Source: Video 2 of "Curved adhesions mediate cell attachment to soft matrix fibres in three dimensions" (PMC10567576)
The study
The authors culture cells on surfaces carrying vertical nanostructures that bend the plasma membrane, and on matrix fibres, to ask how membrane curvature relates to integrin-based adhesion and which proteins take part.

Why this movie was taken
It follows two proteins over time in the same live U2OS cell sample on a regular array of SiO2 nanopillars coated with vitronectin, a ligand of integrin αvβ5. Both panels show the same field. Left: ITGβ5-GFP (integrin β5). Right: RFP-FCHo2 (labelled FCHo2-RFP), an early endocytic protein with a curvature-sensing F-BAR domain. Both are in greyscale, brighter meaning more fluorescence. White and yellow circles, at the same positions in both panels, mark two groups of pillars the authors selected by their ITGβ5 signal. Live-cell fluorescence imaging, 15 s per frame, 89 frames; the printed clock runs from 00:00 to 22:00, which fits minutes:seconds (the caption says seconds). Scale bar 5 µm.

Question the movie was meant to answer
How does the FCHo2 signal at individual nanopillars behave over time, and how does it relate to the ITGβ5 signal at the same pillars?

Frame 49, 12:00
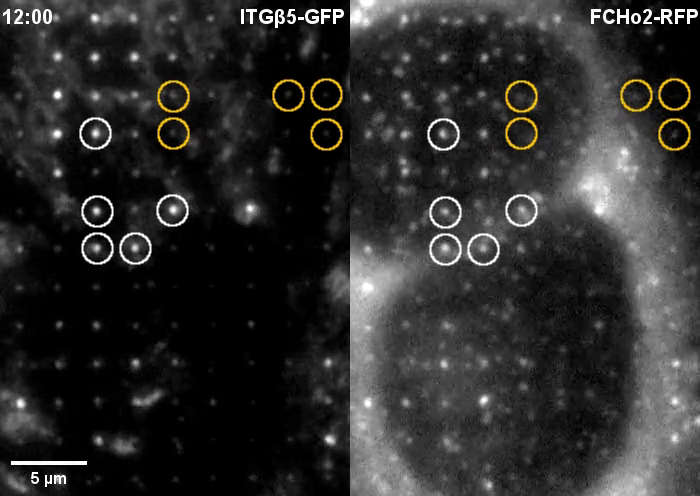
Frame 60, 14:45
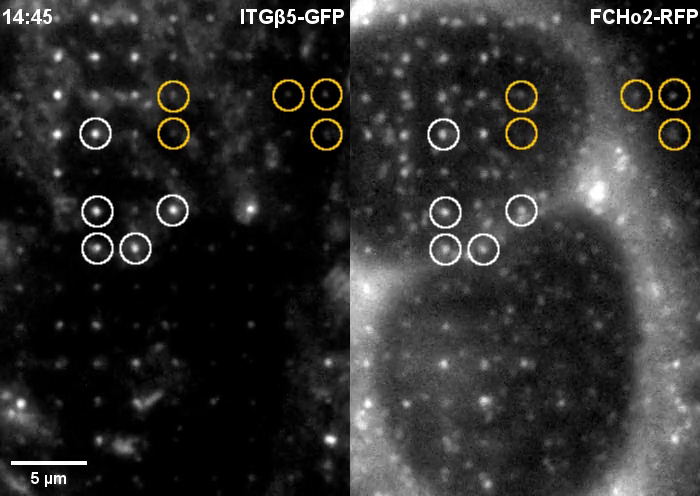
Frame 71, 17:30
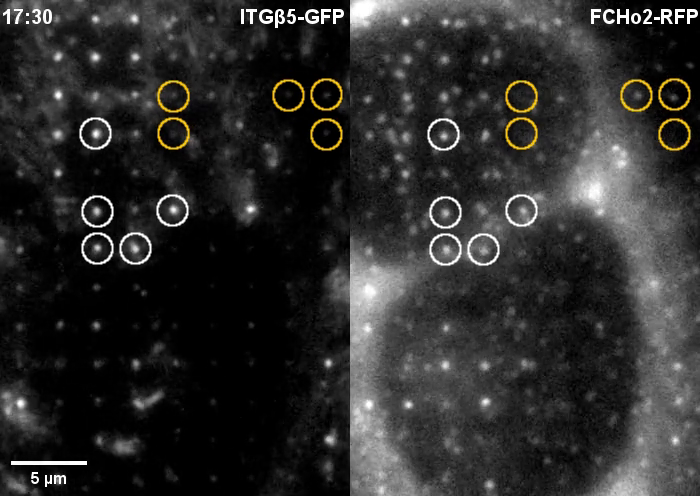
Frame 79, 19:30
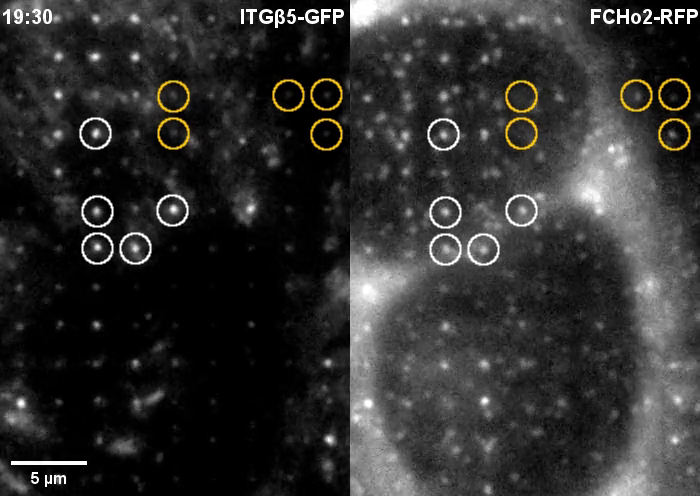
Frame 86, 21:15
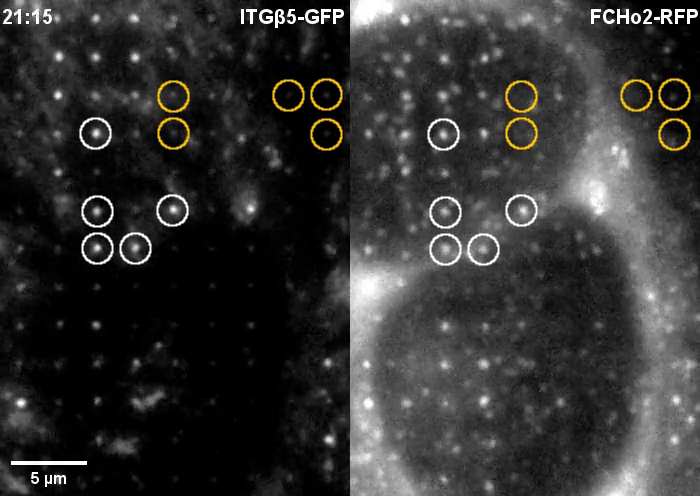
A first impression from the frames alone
Neighbouring β5-poor pillars seem to alternate in FCHo2 occupancy, as if one assembly is passed between adjacent curved sites. Seen: the lower pillar holds FCHo2 for most of the first 14 min while the upper is nearly empty. The upper loads from about 12:30 and the lower empties just after 14:15. The lower then reloads by 18:45 as the upper fades, and near 20:00 they swap again. They overlap clearly only at about 12:30-14:15. A similar exchange occurs under the left side of the lower nucleus near 08:15-09:15, where one pillar loses FCHo2 as the one below gains it. Inference: adjacent sites about 2.5 µm apart may compete for a limited local pool (FCHo2, adaptor or PI(4,5)P2), or a shared piece of membrane may tighten on one pillar and slacken on the next. Earlier notes read this timing as independent. A few switches could be chance, and cytosolic FCHo2 should diffuse too fast to be depleted locally unless a membrane-bound factor is limiting.

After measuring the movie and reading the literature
Do neighbouring pillars trade an endocytic protein?
Two neighbouring pillars seem to take turns holding the membrane-bending protein FCHo2; over the whole movie neighbours are no more opposed than distant pairs, but in its second half they are weakly opposed, so chance timing is likely and a weak local coupling is not excluded.

FCHo2 is an early endocytic protein that binds bent membrane. In this movie it sits steadily on pillars rich in integrin beta5 and flickers on poor ones, as the authors report. The first reader saw two neighbouring poor pillars take turns, and suggested that an assembly or a limited pool is shared between them.

What is seen: the pair does look opposed. The lower pillar is filled early and the upper late, and they swap near frames 74-85. Their correlation is -0.57 over the movie and about -0.6 in frames 60-86, whatever aperture is used. It is weaker than told: over the reader's full window it is about -0.1, both are filled in 18 of 38 frames (19.7 expected), and the summed signal is not conserved. Across far pairs, 7% are as opposed in frames 60-86 and half are in some window of that length, so one such pair proves little.

The deciding test is the population. Over the whole movie, 35 neighbouring pairs of beta5-poor pillars average +0.06 against -0.01 for 917 distant pairs. A loss is no more often met by a gain next door than far away: 28 of 205 against 13.0%, and 10 of 58 against 16.7% in the second half. By the reader's own criterion this refutes a general exchange.

One result goes the other way. Within frames 49-86 the same 35 pairs average -0.145 against zero for distant pairs, and -0.146 without the pair that drew attention. It holds in most apertures and is absent on a sham lattice between pillars. Yet the same pairs lean positive in frames 1-38, the effect fades when all 80 beta5-poor pillars are used or when pillars are chosen by activity within the window (raw), and I tried many windows without correction. It could be a passing local coupling or a fluctuation among slow, short traces.

I therefore favour largely independent bouts, about 70%, and leave about 20% for weak local coupling. The cause is untested: no channel shows membrane, clathrin, actin or lipid. In the other live movie, which lacks FCHo2 and shows another cell, neighbouring membrane signals are weakly positive, which lends no support to membrane slack moving between pillars. Extended Data Fig. 5 shows dynamic actin at beta5-poor pillars, another possible driver.

The flicker is already in the paper; the relation between neighbours is not plotted in Figs 2 and 4 or Extended Data Figs 3, 5, 6 and 7. A second FCHo2 time-lapse with a window fixed in advance would settle it.

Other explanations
1. Weak local coupling or competition between neighbouring beta5-poor pillars, at least late in the movie (about 20%). For: late neighbour opposition in 35 pairs, excluding the focal pair as well, sham clean; pair r -0.57. Against: whole-movie null and reversed sign early, loss-gain matching null in both halves, the third pillar at the same spacing unrelated (+0.06, -0.11). A literally passed assembly is less likely still: no conserved sum in frames 49-86 and no travelling spot seen (circle graphics hide part of the path). 

2. Shared slow trends at this pair (contributor to the pair's -0.57, likely). Lower background fell from 45 to about 10-25 and detrending leaves -0.15 to -0.20. Real slow exchange would also shrink. It does not explain the late population signal, which survives linear detrending. 

3. Membrane tightening on one pillar and slackening on the next (under 5%; untested at these pillars). Video 1 membrane neighbours are positive, +0.13, in another cell; the authors report beta5 turnover without significant wrapping change. 

4. Dynamic actin at beta5-poor pillars drives the bouts (untested; compatible with either reading). Extended Data Fig. 5 shows a dynamic F-actin population there, and quotes 1-2 min lifetimes on gelatin pillars. 

5. Drift, focus or compression (about 5%). Small drift, discrete spots, clean sham lattice.

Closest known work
PMC10567576 (opened in passages, source and nearest): same movie, reports dynamic FCHo2 at beta5-poor pillars. Left over as new: any timing relation between neighbours, which is weak and unreplicated here. 
PMC5762918 (opened in passages): F-BAR cortical waves in RBL mast cells, stable phase shift between areas 2.88 um apart; similar spacing and protein family, but rhythmic travelling waves, not fixed pillars. 
PMC8798043 (opened for keyword passages): FCHo2 puncta lifetimes on reconstituted membranes with and without PI(4,5)P2 domains; no pillars, no competition between sites in the passages read. 
PMC4921775 (opened in passages): transient Fcho1/2-Eps15-AP-2 nanoclusters, AP-2 spots of tens of seconds to minutes; no site-to-site exchange in the passages read. 
PMC2731173 (abstract only): clathrin pits versus plaques. 
Searches on competition between endocytic sites and on where sites form returned no match.

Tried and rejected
My first conclusion, independence at 90%, was too strong: it rested on whole-movie averages, and windowed tests found late opposition. 
Whole-movie neighbour, diagonal and far correlations: no excess opposition. A small raw excess of opposed neighbours in the 67-pillar set (8 of 74 against 5% far) is absent in beta5-poor pillars (1 of 35). 
Loss-gain matching, lagged hand-off, conserved sum (0.49 over the movie, 0.93 in frames 49-86), travelling spot: none supports exchange except the whole-movie sum. 
Power: in the 43-pillar set 9 injected pairs at -0.6 were detected in 88% of runs, 6 pairs in 4%; the 67-pillar injection is uninformative because its baseline p is about 0.07. 
Positive control: FCHo2 against beta5 Spearman 0.79; temporal CV 0.16 high-beta5, 0.64 low-beta5. 
The first Video 1 lattice fit hit its search limit; a check replaces it.

